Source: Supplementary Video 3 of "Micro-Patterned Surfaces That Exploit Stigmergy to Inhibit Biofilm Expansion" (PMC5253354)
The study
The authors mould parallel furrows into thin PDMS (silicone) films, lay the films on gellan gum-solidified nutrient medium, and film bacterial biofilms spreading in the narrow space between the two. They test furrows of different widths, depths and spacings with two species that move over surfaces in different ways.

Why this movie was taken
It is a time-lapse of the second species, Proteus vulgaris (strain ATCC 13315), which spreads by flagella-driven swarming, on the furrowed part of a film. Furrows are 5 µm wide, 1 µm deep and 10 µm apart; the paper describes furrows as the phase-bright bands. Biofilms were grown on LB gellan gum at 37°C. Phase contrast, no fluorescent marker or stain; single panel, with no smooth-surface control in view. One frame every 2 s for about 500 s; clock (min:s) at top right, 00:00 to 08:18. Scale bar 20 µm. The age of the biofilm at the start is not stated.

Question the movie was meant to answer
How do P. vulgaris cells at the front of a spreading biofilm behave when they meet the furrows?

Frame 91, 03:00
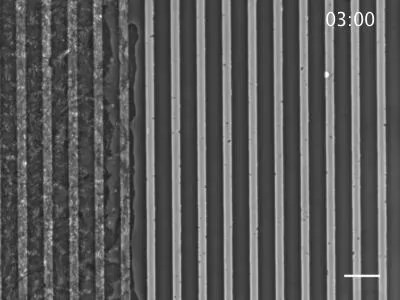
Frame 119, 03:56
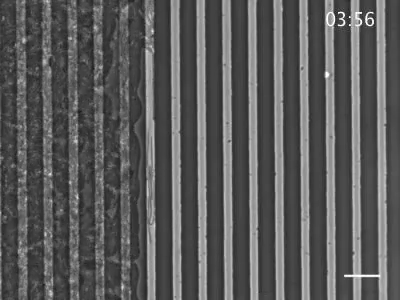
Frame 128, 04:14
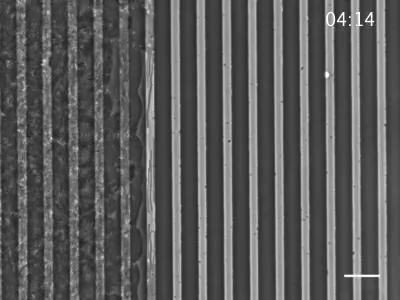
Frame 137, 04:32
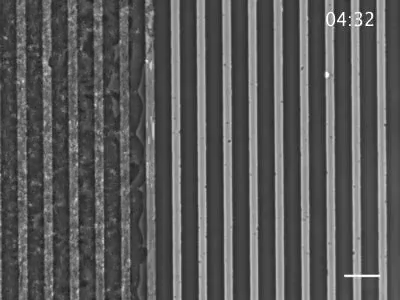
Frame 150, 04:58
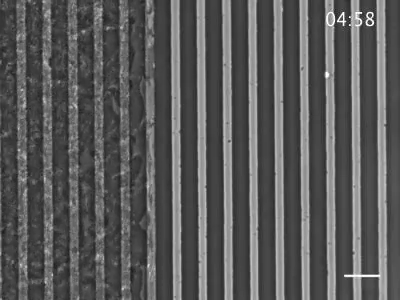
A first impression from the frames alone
Outrunner groups leave a stalled front and cross a furrow that returns almost to its empty brightness behind them. Seen: long, parallel outlines leave the stalled dense front at about 03:48 and run roughly 110 µm along the furrow at about 10-15 µm/s by 03:56. The stretch behind them returns almost to the brightness of the uncolonised furrow. A second blunt-fronted group starts at about 04:00. A blunt grey column in the fifth furrow (01:14-01:20) and outlines in the seventh (07:18-07:34) also leave bright stretches. Known: P. mirabilis swarmers move at comparable speeds and usually need a shared fluid layer. Inference: small rafts may detach with a self-carried droplet and cross an air-filled channel, taking nearly all their liquid with them. The background does not describe detached, self-wetting packets at a biofilm front. Sliding slugs of fluid pushed by pressure behind remain a real alternative.

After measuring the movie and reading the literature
Groups of swarming bacteria run ahead along grooves
When a Proteus vulgaris swarm reaches a narrow groove, small groups of very long cells break from the front and run along it at about 6-11 micrometres per second, an event the authors already report and picture, and nothing shows that the groups carry their own liquid across a dry channel.

What cannot be settled comes first. The droplet idea needs a label for liquid, and the motility idea needs paralysed cells; the movie has neither. Two checks also went against a clean 'detached packet'.

A Proteus vulgaris swarm under a grooved silicone film reaches the sixth furrow and stalls there for about 8 s with a blunt edge. A group then leaves: its thin tip moves at 10.7 µm/s and both ends of its dense body at 11.1 µm/s. Landmarks stay still and a neighbouring furrow is unchanged, so this is real. I count 9 such advances in 3 furrows of this movie: five in furrow 5 at about 5.6-9.9 µm/s, two in furrow 6, and two from opposite ends of furrow 7.

Only 1 of the 9 keeps a near-constant length, about 26-33 µm, and with a stricter threshold even that body breaks into pieces in 3 of 5 frames. Groups in furrow 5 change length and break up. Behind the furrow 6 group, mean brightness returns to within 2 grey levels, but the absolute difference stays three to four times noise. A dark strip along one wall, then dark lines on the other side, almost bridge the front and the group. Complete detachment, and a furrow left empty, are therefore not shown.

The outlines alone could be liquid edges. Fig 5C prints one of these events more sharply, and there the lines are long bodies with free ends, side by side or bent into hairpins; one is arrowed by the authors as a single cell. Identity for the other eight advances rests on likeness. Related swarmers reach 10-100 µm and fold in half, and swarm-derived cells swim at 13 µm/s in liquid. Long motile swarmers therefore explain the shapes and speeds, though a push from behind may drive the first burst.

Whether the furrow was already wet is open. The arrowed cell has no liquid boundary, but the brightening before arrival, which I first took as support, is uneven and the controls also vary. The stall, blunt fronts and bent leading cells fit an air-liquid edge.

Video 2, same species, begins with a continuous column at 1.4 µm/s and shows gaps and hairpin fronts only later; Video 1, P. aeruginosa, has slow columns and solitary cells.

The source paper already states and pictures cells leaving the front to run along the furrow. Figs 1 and 6 and Supplementary Figure 1 add nothing on this. What is left is small: speeds, and groups as well as single cells, in one movie.

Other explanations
1. Self-wetting droplet crossing an air-filled channel (first reader): about 15%. For: 8 s stall at a blunt edge, bent leading cells, 1 of 9 advances with near-constant length. Against: dark strip and trailing lines almost bridge the group to the front; no liquid boundary around the 1 arrowed cell. Needs dye; not run.
2. Passive carriage by fluid pushed from the front or by gel movement, as main driver: about 20-25%. For: tip and tail share a speed in 1 of 9 advances; abrupt start after a stall. Against: groups with different speeds, opposite directions in furrow 7, a second group stopping in furrow 6 while lines ahead still move. Needs paralysed cells or beads and faster frames; at 2 s and about 20 µm per step, individuals cannot be followed.
3. Sliding liquid edges without cells: under 5% for the pictured event; not separately excluded for the other 8.
4. Drift, focus or splicing: under 2%.

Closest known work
Nearest: PMC5253354 (source, opened): same event, described as cells leaving the front and migrating singly. Left as new: speeds, and that many leave as groups (9 advances in one movie). PMC6786863 (opened): P. mirabilis swarmers 10-100 µm long bend in half in a moving colony; no furrows. PMC7298715 (opened): rafts form and dissociate in swarms; P. mirabilis 13.3 µm/s, short cells in liquid. PMC9478170 (opened, selected passages): review of P. mirabilis on surfaces; no detached groups in what I read. PMC427392 (Jones 2004, swarmer rafts): tried, not in the open collection, so raft literature is incompletely checked. Abstracts only: PMC4725831 (film thickness and flagellar motility on rough surfaces), PMC6491038 and PMC4613199 (fluid in swarms), PMC8112864 (swarmers in wells).

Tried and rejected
Read the outlines as liquid edges from the low-resolution strips; dropped for the pictured event after Fig 5C. Claimed a 25-35 µm clear gap behind the group; withdrawn because left-side darkening fills most of it. Claimed constant group length as general; narrowed to 1 of 9 after a second threshold. Used advance brightening as evidence for a wet furrow; downgraded because profiles are uneven and controls vary. Cross-profile behind the group cannot separate film from cells or halo. First packet sought in Video 2 and Video 1: absent in both. Eight searches found no self-wetting packets; weak evidence.

